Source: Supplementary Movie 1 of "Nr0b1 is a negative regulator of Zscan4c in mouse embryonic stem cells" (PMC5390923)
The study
The authors make male mouse ES cells in which the Nr0b1 gene can be deleted with Cre-loxP, and test what its loss does to the cells and their gene expression.

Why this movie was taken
To follow a Zscan4c reporter over time in living cells with and without Nr0b1. The cells carry mCherry driven by the Zscan4c promoter, so brightness reports activity of that promoter. Top row, labelled "Wt": control cells (the caption says Nr0b1 fl/Y, floxed but not deleted). Bottom row, labelled "Dax1-KO": Nr0b1 KO/Y cells. Left panels appear to be transmitted light; right panels, mCherry fluorescence (inferred, not labelled). Cells were seeded sparsely on E-cadherin-Fc and imaged on a spinning-disk confocal microscope, 10x objective, one image per hour. The printed clock runs from 01:00 to 001:11:00, read as 1 h to 1 day 11 h (35 h). The file repeats frames (84 frames, about 35 distinct). No scale is given.

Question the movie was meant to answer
When and in which cells does the Zscan4c reporter signal change over time, and does this differ between the two genotypes?

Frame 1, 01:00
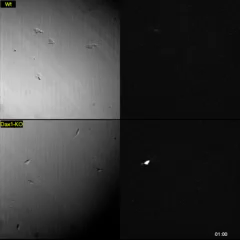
Mouse ES cells are pluripotent cells that constantly divide, and in ordinary cultures only a few percent at a time switch on Zscan4, usually transiently, along with other genes typical of the two-cell embryo. Here the Zscan4c promoter drives mCherry, so brightness reports entry into that state, with a lag while the protein matures and probably a slow fade after the promoter shuts off. Nr0b1 (Dax1) is an orphan nuclear receptor that often acts as a corepressor. It is X-linked, so deleting one copy leaves these male cells with none. The movie asks whether its loss changes when, and in how many cells, the promoter fires. The E-cadherin-Fc substrate engages the cells' own E-cadherin, which lets them spread individually rather than pile into domed colonies, so each cell's history can be followed.

At 1 h both genotypes are sparse, with a few attached, flattened or elongated cells or small groups. One knockout cell, or possibly a tight pair, is already strongly mCherry-positive, so its promoter fired before imaging began. The other knockout cells are dark, so losing Nr0b1 does not keep the reporter visibly on in every cell. Among controls, only one group shows a barely detectable signal. With so few cells, this difference could be chance.

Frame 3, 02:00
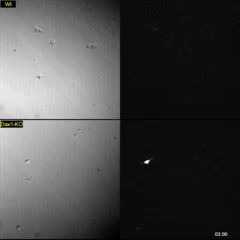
By 3 h on the printed clock, a reporter-dark knockout cell has probably divided: it was elongated at 1 h, rounded up at 2 h, and two small cells now lie in its place. ES cells cycle fast, and rounding before separation fits mitosis. Neither presumed daughter shows mCherry, so a cell without Nr0b1 can apparently divide without visibly activating the reporter. Another dark knockout cell has just drawn in and rounded, perhaps entering mitosis or merely loosening its grip.

The strongly positive knockout cell stays bright and has extended a thin, mCherry-filled process, so it is still attached and actively changing shape. Persistent brightness does not prove ongoing transcription, because mCherry is long-lived. A different, well-separated knockout cell now shows a very faint signal. This may be early promoter activity, but the cell has also become more compact, which could concentrate a little existing mCherry. Controls shift and reshape slightly, with no new signal beyond the one dim group.

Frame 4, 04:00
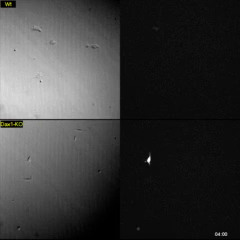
The presumed daughters of the reporter-dark knockout cell are now re-spreading, which strengthens the case that their parent divided. Both have changed from small, compact bodies into thin, elongated cells, and they lie slightly farther apart. After mitosis, cells rebuild their adhesions and actin cytoskeleton, here probably through E-cadherin gripping the Fc-coated surface. Neither shows mCherry, though one hour is too short to rule out recent promoter activation. The other dark, rounded knockout cell is still compact and undivided, so mitosis is now less likely, since it usually takes about an hour or less in ES cells.

The strongly positive knockout cell has swung its long axis around and sent its main process in a new direction, so it remains motile while carrying mCherry. The faint knockout cell brightens: its total mCherry roughly doubles within the hour while its rounded body stays about the same size. Concentration alone would leave the total unchanged, so new or newly maturing mCherry is more likely. One control group has stretched into two parts joined by a thin link, without mCherry; the dim control group is unchanged.

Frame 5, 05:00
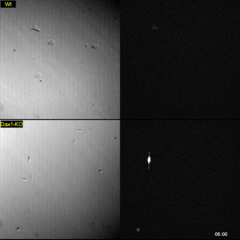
Over this hour most cells remodel their shape and contacts, and no new cell visibly switches on the Zscan4c reporter in either genotype. The faint knockout cell nevertheless keeps gaining signal: its total mCherry rises by about half while its rounded body barely changes, so protein is probably still being made or maturing. The strongly positive knockout cell has withdrawn its side process and become a spindle with thin, mCherry-filled extensions at opposite ends, probably as actin-driven protrusions compete for grip on the E-cadherin-Fc.

The presumed knockout daughters have moved farther apart and remain reporter-dark. Near the positive cell, what looked like one bent knockout cell is now two thin, separate bodies. Without visible rounding, these are more likely two cells breaking contact than a fresh division, though hourly images could miss a quick one. The dark, rounded knockout cell is elongating slightly as one body, further weakening the mitosis idea.

Among controls, the thin link between the stretched pair is no longer visible, and a neighbouring cell has spread into an angular shape. The one dim group stays dim.

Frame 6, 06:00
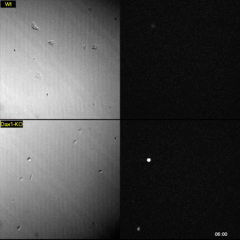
The strongly mCherry-positive knockout cell has pulled in both extensions and rounded into a compact sphere within the hour, probably preparing to divide. In mitosis, cells loosen their adhesions and stiffen the actin cortex, which would produce this change; stress or a temporary loss of grip could look the same. Two positive cells in its place would support division. Its signal is too near saturation to tell whether the promoter is still active.

The faint knockout cell is now visibly brighter, and this time it is elongating rather than rounding. That favours newly made or newly matured mCherry over simple concentration, so its Zscan4c promoter was probably active recently. The other knockout cells, including the presumed daughters, change shape but stay dark.

Among controls, the dim group has become more compact without brightening. A small, dense body beside another group has moved well away, probably a loosely attached or dying cell, or debris, rather than a migrating healthy one.

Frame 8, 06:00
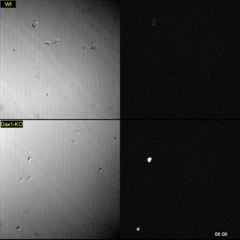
In the knockout, the two mCherry-positive cells are still the only clear reporters; no dark cell has visibly joined them by 8 h on the printed clock. The strongly positive cell stayed spherical through 7 h and is now slightly elongated, without separating. This could be two daughters still touching, or one cell starting to re-spread, so division remains unproven. The weaker cell's total mCherry rises by about 70% from 6 to 8 h without its lit area shrinking, so synthesis or maturation, more than concentration, explains the brightening. The dark cell that had begun elongating has rounded again without dividing.

Among controls, the dim group's positive cell has probably divided. It is compact at 6 h, gives a brighter signal in two touching spots over a dense body at 7 h, and by 8 h the two parts are fainter and drawing apart. Its total mCherry changes little, so rounding concentrated existing protein that two daughters then shared. Elsewhere, one compact control body stretched out by 7 h and is now two spread, separate, reporter-dark cells; either two touching cells crawled apart or a division was missed between images.

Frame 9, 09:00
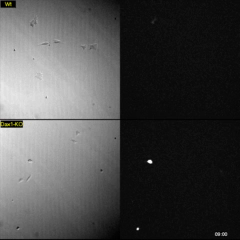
A third knockout cell may be starting to show the Zscan4c reporter. The dark cell that repeatedly rounded without dividing now coincides with a signal barely above background at 9 h on the printed clock. If real, this would be recent promoter activation with the first mCherry maturing. It is faint enough to be noise or autofluorescence from a stressed, compact cell, so it must persist and brighten to count.

The strongly positive knockout cell is re-spreading as a single body with a short, mCherry-filled point at one end. That weakens the mitosis idea, though two tightly apposed daughters are still possible. The weaker positive cell is more intense but also smaller, so concentration could explain this step.

The control cells spread further, and the recently separated pair has elongated and moved apart, still reporter-dark. The dim control group is extending branches, and its weak mCherry follows that new shape without brightening, consistent with existing protein being redistributed.

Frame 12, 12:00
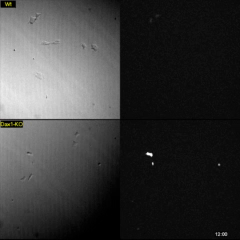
The third knockout cell now has a convincing Zscan4c reporter signal: its mCherry rises at each hour from 9 to 12 h while the cell stays similarly compact. New mCherry from recent promoter activity explains this better than noise or concentration, although autofluorescence from a stressed, rounded cell remains possible.

The weaker positive knockout cell loses nearly all its mCherry between 9 and 10 h, leaving a small body behind. Promoter shutdown cannot clear such a stable protein so quickly. The membrane probably ruptured and released it, so the earlier compaction was likely a step toward death.

The strongly positive knockout cell becomes irregular, then sheds a small mCherry-filled body that is separate by 12 h. This looks too small for a normal daughter and is more likely a cell fragment. The remaining bright, lobed mass could be one cell or two.

Among controls, the dim group's two faint parts move apart without brightening, and the separated dark pair touches again through thin processes.

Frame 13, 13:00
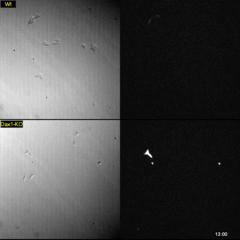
The strongly mCherry-positive knockout cell has recovered its grip on the E-cadherin-Fc. The lobed mass seen at 12 h has spread into a three-pointed shape with mCherry filling each arm, in both the fluorescence and the transmitted view. This looks like one living cell re-extending protrusions rather than two daughters, although two tightly joined cells cannot be fully excluded. The body it shed has become smaller and rounder and shows no spreading, which supports a cell fragment over a viable daughter. The parent cell evidently survived the loss.

The third knockout cell brightens again while staying compact and unspread, so its mCherry is probably still accumulating. Its persistent rounding leaves its health uncertain: the weaker positive cell also became compact while bright before losing its signal. The other knockout cells reshape but remain dark.

In the dim control group, one cell stretches and its faint mCherry thins along with it, again without brightening. The other controls stay reporter-dark.

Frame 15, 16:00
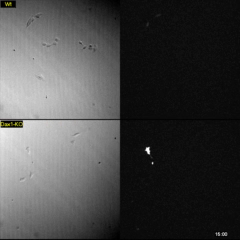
The third knockout cell has lost nearly all its mCherry, dimming by 14 h and almost gone by 15 h on the printed clock, while its compact body stays in place. This is too fast for promoter shutdown and dilution without division, so its membrane probably leaked, as in the earlier weaker positive cell. Its hourly rise is now weaker evidence for healthy Zscan4c activation, because stress or autofluorescence in a dying cell could have contributed.

The strongly positive knockout cell retracts its broad arms into a lobed mass, leaving one thin mCherry-filled process toward the shed fragment. The fragment stays bright, so its membrane is probably still sealed.

Controls appear to be proliferating. One compact, rounded cell at 14 h is replaced by two small bodies at 15 h, consistent with mitosis, and the neighbouring chain now resolves into about four bodies, suggesting further division. These cells remain reporter-dark, and the dim group stays dim.

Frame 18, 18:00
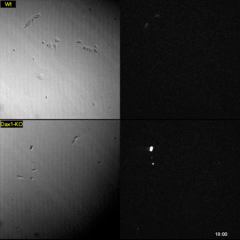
A reporter-dark knockout cell below the strongly positive one has divided. It is one drawn-out body at 16 h, two small rounded bodies pressed together at 17 h, and two separated, re-spreading cells at 18 h. The mother and both daughters lack visible mCherry, so cells without Nr0b1 can again cycle without detectably firing the Zscan4c promoter.

The strongly positive cell loses its grip again: it shortens from an elongated shape at 16 h to a compact, dense body at 17 h, slightly elongated with a hint of two lobes by 18 h. This could be mitosis, but its earlier rounding ended in re-spreading, and the two other knockout cells that compacted while bright lost their mCherry. Its thin process has been reduced to a faint dot, probably left when it retracted. The shed fragment remains positive.

Control groups look slightly larger and more crowded, probably through proliferation. Their dark cells stay dark, and the dim group's two faint parts do not brighten.

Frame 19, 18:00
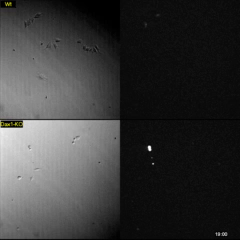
A reporter-dark knockout cell next to the recent daughters has rounded up, going from a flat, elongated body at 18 h to a compact, round one at 19 h. It may be entering mitosis, when cells loosen their adhesions and stiffen their cortex, but only two cells in its place would confirm this. In the distant dark group, the bent, elongated cells now resolve into about three smaller bodies, which suggests a division or cells drawing in and separating. The two recent daughters keep re-spreading into thin shapes, as expected after mitosis. None of these cells shows mCherry.

The strongly positive cell has shifted and turned slightly but stays compact and two-lobed without separating, so division is still unproven. Its shed fragment keeps its signal.

Control cells spread and crowd further, one small body beside the middle group becoming rounder. The dim group's two parts change shape without clear brightening, and no new reporter cell appears in either genotype.

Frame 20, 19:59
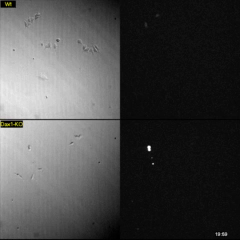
The reporter-dark knockout cell that was rounded at 19 h has probably divided. By 20 h on the printed clock its place is taken by what look like two thin bodies lying nearly end to end, already spreading. The short rounding followed by quick re-spreading fits mitosis, although a single cell stretching out again is hard to exclude at this resolution. Neither part shows mCherry. In the distant dark group, one knockout cell has moved away from its neighbours and all have flattened, so they still grip the E-cadherin-Fc.

The strongly positive cell now has a clearer waist between its two lobes. This modestly favours two closely joined daughters, but the lobes have not separated and a misshapen single cell remains possible.

Among controls, one flattened cell at the edge of the middle group has become round and dense, perhaps entering mitosis. The dim pair does not brighten, and no new reporter cell appears in either genotype, so these cells keep cycling without visible promoter activation.

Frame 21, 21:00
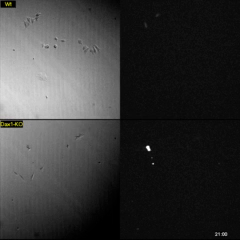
In the control middle group, the cell that had rounded up by 20 h has probably divided. Two separate bodies now lie where it was, one already spreading, which fits mitosis finishing within the hour. Two neighbouring control cells have become round and dense, perhaps the next to enter mitosis. All of these cells are reporter-dark, so the group is growing without detectable Zscan4c promoter activity, and the dim pair elsewhere does not brighten.

In the knockout, the two presumed daughters from the 19 h rounding now have a clear gap between them and are both thin and spread, making division more convincing than a single cell stretching. They lack visible mCherry. In the distant group, the lone cell has moved further from its neighbours and become compact, either preparing for mitosis or losing grip. The pair it left behind now carries a diffuse trace of signal, just above noise. This could be the first mCherry from a newly active promoter, but it needs to persist and rise.

The strongly positive cell has tilted and its waist is less distinct, which weakens the case for two daughters there. Its shed fragment keeps its mCherry.

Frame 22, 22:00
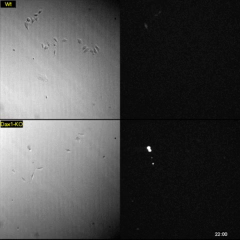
The dense, rounded control cells in the middle group are dividing: two separate bodies now lie where one was, one already thin and spreading. Both are reporter-dark, so this group keeps growing without detectable Zscan4c promoter activity. In the dim control group, one faint mCherry patch has become two fainter spots, each over its own small body. This fits a division sharing out existing protein, though stretching is possible, and it is not promoter activation.

The lone knockout cell has flattened again as one body, so its compaction was a temporary loss of grip rather than mitosis. Its former neighbours have separated into two bodies, one of which keeps a trace of signal close to noise. The presumed daughters from the 19 h rounding crawl farther apart, and the older sister pair now appears linked by a thin process; these four stay dark.

The strongly positive cell's waist is distinct again; because it comes and goes without separation, it says little about division. A compact knockout body has shifted without spreading, carrying only a trace of signal, and is probably a loosely attached dead cell.

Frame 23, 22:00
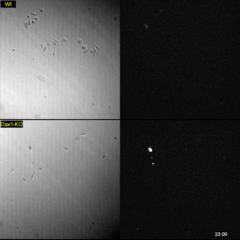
Two cells of the distant knockout group may be starting to show the Zscan4c reporter. By 23 h on the printed clock, the lone cell and one of its former neighbours each coincide with a signal just above background, roughly twice that over dark knockout cells. It is still too faint to be certain.

In the dim control group, the two fainter mCherry spots have moved apart and now overlie two different cells, one of which has pulled away from its neighbours. That favours existing protein shared between two cells over one stretching cell. Both spots are near background; the group's other positive cell keeps a somewhat stronger signal. In the rightmost control group, one of two parallel, elongated cells has become round and dense, perhaps entering mitosis. A very flat, reporter-dark control cell, set apart from the groups, spreads a fringed edge.

In the knockout, the older sister pair has lost its thin link as one sister drew in its body, so the link was probably a passing contact. The strongly positive cell has shortened into a single compact mass with less recorded mCherry, again without separating. Contraction within a saturated signal, or some leakage, explains this better than division. Its fragment keeps its mCherry.

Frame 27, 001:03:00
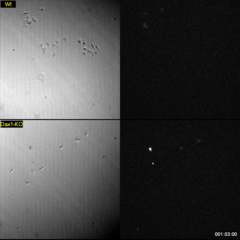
Two more knockout cells now clearly switch on the Zscan4c reporter. Both belong to the distant group: their traces, just above background at 23 h on the printed clock, roughly double in intensity by 27 h. Unlike the earlier cells that lost their mCherry, these cells stay spread or elongated and the signal overlies their bodies, which favours recent promoter activation in living cells, although it is still weak. Their nearby neighbour stays dark. They may be sisters from the apparent 19 h division in this group, which could explain the similar timing, but that is a guess.

The strongly positive knockout cell loses nearly half its signal between 25 and 26 h and then holds steady, probably through shedding or partial leakage; no division is seen. Its fragment persists.

In the dim control group, the brighter positive cell has probably divided: at 24 h its signal is two adjacent spots over dense bodies, merging again as the bodies spread by 25 h, with little lasting gain. In the rightmost control group, several cells round by 25 h, and at least two are replaced by pairs of smaller bodies by 27 h, consistent with closely timed, reporter-dark mitoses.

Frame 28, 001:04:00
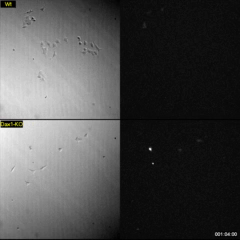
The two newly positive knockout cells are slowly gaining Zscan4c reporter signal in what look like living, attached cells. One has crawled a short distance and drawn into a more compact, wedge-like body, and its mCherry has moved with it, so this is real cell-associated signal rather than background. The other reshapes but stays spread. Both are slightly brighter than an hour ago, extending a rise of several hours, so their promoters were probably active recently and mCherry is still being made or maturing. Their elongated neighbour remains dark, as do the other spread knockout cells. The strongly positive cell and its fragment keep their mCherry.

Controls keep dividing. In the rightmost group, a dense, rounded cell is replaced by two closely spaced bodies, as expected if mitosis finished within the hour. In the dim group, two dense bodies now sit side by side at one edge, perhaps another division. The dim group's faint mCherry changes outline with its cells but does not strengthen.

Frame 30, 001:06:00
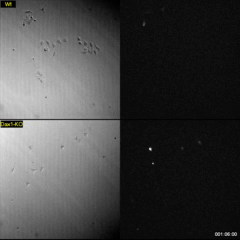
The dim control group now gives a clearer Zscan4c reporter signal. Its broad, faint mCherry patch becomes compact by 29 h and brighter by 30 h, overlying a control cell that has contracted into a small, dense body at the group's edge. The peak nearly doubles but total mCherry rises only by about a quarter, so concentration of existing protein explains most of this. This signal comes from the lineage that apparently divided at 24 h; another mitosis six hours later would be early for ES cells, whose cycles usually take about 10 h or more (PMC4834046), so stress-related contraction is also possible. The other faint control signals stay near background.

The two newly positive knockout cells keep their weak mCherry, and one has brightened a little further. One keeps crawling with its signal. The other's elongated signal becomes compact as its body resolves into two small parts, either a division or one unevenly contracting cell. Their neighbour spreads but stays dark, so no further knockout cell has joined them. The strongly positive cell and fragment change little.

Reporter-dark controls keep cycling: in the lowest group two compact bodies at 29 h stretch into thin cells by 30 h, as after division, and a middle-group cell rounds up, perhaps entering mitosis.

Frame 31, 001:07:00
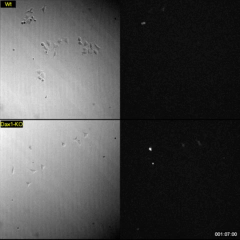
The compact mCherry signal at the edge of the dim control group has become a short bar with two parts, overlying two dense bodies side by side. This could be a fresh division sharing the reporter. However, this lineage apparently divided only seven hours ago, so the two bodies may instead be those daughters, both now contracted. The peak has about doubled since 28 h and the total has risen by roughly half, so rounding concentrated existing protein but some new or maturing mCherry may add to it. Rounding before mitosis and shrinkage under stress cannot yet be separated here.

The two late-positive knockout cells keep their mCherry. One crawls on with an unchanged signal. The other's signal has lengthened again, mainly along one of the two neighbouring bodies; its peak is lower but its total falls little, as expected when the same protein is spread out. Sisters should share mCherry, so the suspected division there is now less likely.

Reporter-dark controls keep cycling: the rounded middle-group cell gives way to a thin body and a small dense one, probably daughters, while a neighbour rounds up, and the lowest group now resolves into about four bodies. The strongly positive knockout cell and its fragment are unchanged.

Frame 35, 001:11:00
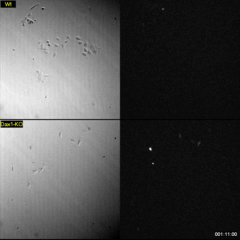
The dim control group appears to lose positive cells to death. Its paired compact bodies stay bright at 32 h on the printed clock, then lose most of their total mCherry by 33 h. Re-spreading would spread the protein out, not remove it, and at least one body stays small and dense through 35 h. Membrane leakage from dying cells is therefore more likely, as in the two compact knockout cells earlier. The other faint control cell, elongated at 33-34 h, rounds up by 35 h and its mCherry becomes a brighter, compact spot, largely by concentration. Elsewhere, reporter-dark controls keep dividing: a middle-group cell rounds at 33 h and is replaced by two bodies by 34 h.

In the knockout, both late-activating cells keep weak, fairly steady mCherry while spread and moving. A trace now overlies the compact pair's second body as the two separate, which reopens the possibility of division there. A dark knockout cell rounds at 34 h and has probably divided by 35 h. The strongly positive cell and fragment are unchanged; the cell has scarcely moved since 26 h, so it may no longer be alive.

By 35 h knockout cells show more reporter-positive events, but too few cells are present to establish a genotype difference.

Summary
Zscan4c promoter activity drives mCherry production. The protein then lingers, so brightness reflects past as well as current activity and also changes with dilution, cell shape and leakage. The notes follow the first 35 h; the movie continues with new hourly images to 84 h (003:12:00).

One knockout cell was already strongly positive at 1 h. It repeatedly rounded and re-spread, shed an mCherry-filled fragment by 12 h, became compact by about 17 h, lost nearly half its signal at 25-26 h and then stayed almost motionless to 84 h, so it is probably a dead or arrested remnant. A second knockout cell gained mCherry about ninefold from 3 to 8 h and a third about sevenfold from 9 to 13 h. Both were compact and abruptly lost their signal, by 10 h and 15 h, probably through membrane leakage as they died. Two spread, moving knockout cells rose from a trace at 21-23 h and stayed weakly positive.

Controls divided repeatedly. One control group carried dim mCherry from the start. Its total roughly tripled by 18 h as positive cells divided, but each stayed faint. These cells contracted, brightened and lost most of their signal by 33 h and 40 h, leaving static dense bodies, probably dead.

After 35 h activation became stronger in both genotypes. A knockout cell near the field edge was strong by about 48 h, two in the previously dark lineage rose from about 53-60 h, and a distant pair saturated by 68 h. Control cells began later: two in the lowest group rose clearly from about 59-68 h, two neighbours in the rightmost group switched on at about 73-76 h, and another by about 80 h. By 84 h roughly ten knockout bodies were bright out of about 25, against a similar number in a far more crowded control field.

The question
The movie largely answers this for these two fields. Sustained activation in living cells started at about 21-24 h in the knockout (23 and 27 h frames) and at about 59 h or later in controls, apart from the one dim control lineage. A much larger share of knockout cells was positive at the end. This supports Nr0b1 loss making promoter activation earlier and more frequent. It does not prove it: there is one field per genotype, few founder cells, shared ancestry, and a knockout cell that was positive before imaging. Some knockout cells stayed dark to the end, so loss of Nr0b1 is not sufficient for visible activation in every cell, and controls activate too, so it is not required.

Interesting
1. Several brightly positive knockout cells ended as round, dense bodies that lost signal or stopped moving, including one from the second lineage that peaked near 64 h. By contrast, two bright control neighbours each became two bodies at about 78-79 h, apparently dividing while positive. Others have proposed that hyperactive Zscan4 can cause cell death (PMC4834046). Alternatively, stressed cells may simply activate or concentrate the reporter, as the dying dim control lineage warns. Confidence is low to moderate. Test: combine the reporter with a viability dye and a cell-cycle sensor, and reduce Zscan4 in knockout cells to see whether survival improves.

2. By 35 h controls had expanded to roughly thirty bodies but knockout cells only to about ten, and by 84 h the control field was a crowded sheet while the knockout field held about 25. In other work Dax1-null ES cells grow slightly more slowly in 2i/LIF and die extensively in LIF/serum (PMC8286181). Starting numbers differed and some early knockout cells died. Confidence in the difference within these fields is high; in its genetic cause, low. Test: replicate lineage tracking with Nr0b1 add-back, scoring division and death separately.

3. Activation came in neighbours: two distant knockout cells at 21-25 h, two in the other knockout lineage at 53-60 h, and control pairs at 59-68 h and 73-76 h. They may have inherited a primed chromatin state or similar cell-cycle timing, since sister ES cells have similar cycle lengths (PMC4834046), or responded to a local cue. Confidence is moderate that the clustering is real, low in its cause. Test: compare activation times in sisters, cousins and unrelated neighbours, using a short-lived reporter with a nuclear lineage marker.

